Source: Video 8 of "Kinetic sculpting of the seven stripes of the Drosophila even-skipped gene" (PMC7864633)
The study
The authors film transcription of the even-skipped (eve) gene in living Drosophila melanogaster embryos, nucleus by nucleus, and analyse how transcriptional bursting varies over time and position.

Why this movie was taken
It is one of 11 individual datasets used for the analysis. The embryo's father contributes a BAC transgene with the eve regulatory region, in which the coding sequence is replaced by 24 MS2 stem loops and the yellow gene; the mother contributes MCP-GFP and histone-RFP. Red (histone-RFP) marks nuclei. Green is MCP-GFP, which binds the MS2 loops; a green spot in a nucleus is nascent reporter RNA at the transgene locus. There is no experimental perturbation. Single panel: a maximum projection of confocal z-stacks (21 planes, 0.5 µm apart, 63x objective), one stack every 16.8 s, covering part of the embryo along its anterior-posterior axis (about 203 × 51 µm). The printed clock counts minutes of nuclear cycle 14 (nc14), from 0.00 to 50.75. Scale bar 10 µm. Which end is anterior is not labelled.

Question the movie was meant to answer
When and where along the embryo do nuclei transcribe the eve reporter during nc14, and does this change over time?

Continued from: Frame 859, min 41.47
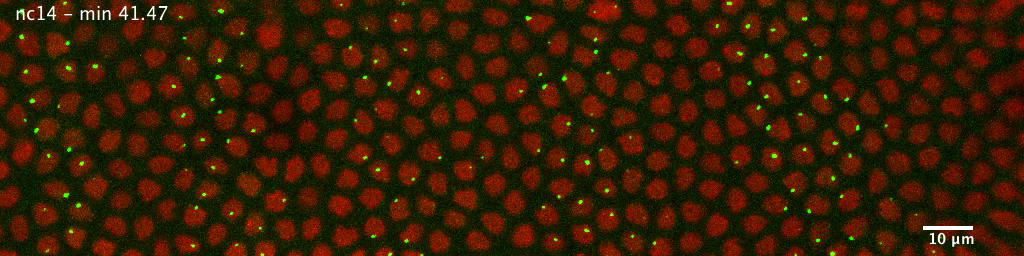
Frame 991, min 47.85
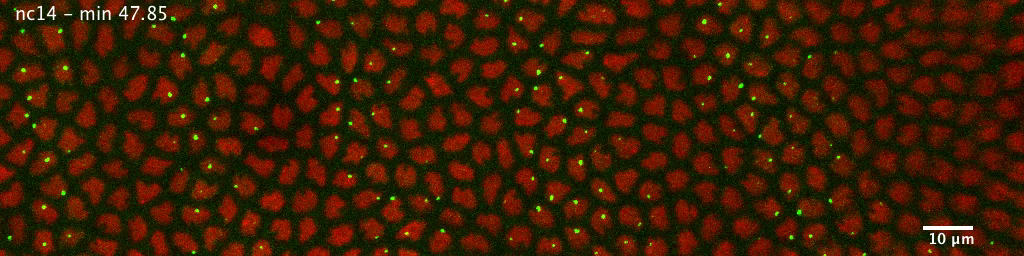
The nuclei change shape together as the blastoderm nears the end of cellularisation. Rounded histone-RFP outlines become angular from about minute 43.5 and are notched or lobed across much of the field by 47.85. Known work links late-nc14 nuclear wrinkling to farnesylated lamina proteins such as Kugelkern and to microtubule forces, so these probably act here, although squeezing by newly forming cells could contribute. Most nuclei also drift about 1–2 µm away from the dense domain's end, perhaps an early sign of gastrulation movements.

The eve bands persist through this remodelling, so distorted nuclei still transcribe, and they keep advancing toward the later-dividing end relative to the nuclei, by about 1–4 µm. The dense domain's outer flank keeps retreating: its outermost MCP-GFP spots fade from about minute 42 and most are gone by 46, and another nearby is dark by 47.85. The progressive fading fits polymerase run-off without reinitiation, though dim, blurred nuclei at that end make focus a caveat. Near the opposite end, a bright locus disappears while its neighbours stay active, so promoters still switch individually within a stable band.

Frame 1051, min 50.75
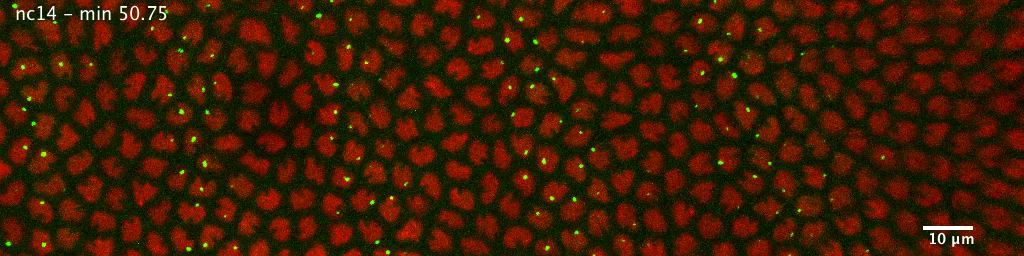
The eve bands last to the end of the recording at roughly their established spacing, but promoters within and around them still switch. In the band nearest the end opposite the dense domain, a dark nucleus shows a trace of MCP-GFP by about 49.3–49.6 and a clear spot at 50.17 and 50.75. A weak locus nearby strengthens and another fades below detection, while five neighbours stay active throughout. Local inputs thus probably set the odds of initiation without synchronising promoters.

The once-dense domain loses more loci, especially on its outer flank, where several spots weaken progressively, as expected if polymerases run off without replacement. Silencing is not absolute: one isolated nucleus beyond that flank lights up by 48.72 and stays on, perhaps an escape from incomplete repression. Dim histone-RFP there keeps focus a caveat for the losses.

Many nuclei are now notched or C-shaped, yet still transcribe. They drift only slightly, and no gastrulation furrow is visible, so the link to gastrulation suggested earlier remains unproven.

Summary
Broad activator and gap-protein inputs set each nucleus's odds of transcribing eve, and each promoter then bursts on its own. Mitosis 13 sweeps the field until just after minute 2, and daughter nuclei swell and shift while the reporter is silent. One locus gains an MCP-GFP spot at 4.06, loses it by 7.8 and regains it by 10.15. Activation spreads nucleus by nucleus to scattered sites across the field, reaching about 40% of nuclei at 12.5 and half by 17–19, densest mid-field. By 23 the mid-field band darkens at its centre and on its later-dividing side, while activity builds toward both ends. Loci on that side rekindle, and five bands, about 30–50 µm apart, are separate by 29.6. The bands then move toward the later-dividing end through nearly stationary nuclei, gaining active nuclei on one flank and losing them on the other. Single promoters still switch on and off at 50.75, in nuclei that have become notched. Bands therefore form and move mainly by changing which nuclei initiate, probably through gap repression combined with polymerase run-off.

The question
Reporter transcription begins near minute 4.1 in one nucleus and is widespread by 12.47, without stripes. It becomes regional from 18.85 and forms five bands by 29.58, which fill in by 34.80 and persist, shifting, to 50.75. Timing and pattern therefore change, both across the field and within single nuclei. The movie answers when and where within the field clearly; comparing 5.51, 12.47, 29.58 and 50.75 shows it. Position along the embryo is not labelled here, but the authors' companion renderings assign these bands to stripes 3–7, with the later-dividing end anterior. Burst rates, durations and the causes of repression need quantified traces and perturbation. Weak spots may be missed, sudden focus changes (as at 12.76) alter many spots at once, and dim histone-RFP late in the dense domain leaves some losses uncertain.

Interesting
1. After the mitotic wave, nuclei converge and then turn back, coming nearly to rest by 9. Across the half of the field where both could be timed, nuclei reverse about 4.2 minutes after their own anaphase, and the reversal travels at about 46 µm per minute, like the mitotic wave. Nuclear displacements following anaphase as a wave are known (PMC3813724). I am confident of the motion and its timing, not the force: elastic recoil or a returning cytoplasmic flow. Imaging myosin and yolk particles, then inhibiting Rho kinase or actin, would test it.

2. Between 29.6 and 50.2 the bands shift toward the later-dividing end relative to the nuclei, by about 4–5 µm in the two bands nearest that end and 12–15 µm in the other three. One group of nuclei between bands is 83% active at 15.9, 4% at 26.4 and 83% at 50.8. Eve stripes are known to shift anteriorly as gap domains do (PMC5633203), so moving gap boundaries are the likely cause, though a handover from early stripe enhancers to the late autoregulatory element could add to it. The shift is clear, the mechanism a guess. Deleting individual enhancers from the BAC, or imaging gap proteins alongside MS2, could distinguish these.

3. Nuclei become angular from 43.5 and C-shaped by 50.75, yet still transcribe, and even a dark locus restarts. Initiation may tolerate severe envelope deformation. I am confident they coexist, not that shape has no effect. Comparing bursting with and without Kugelkern would test this.

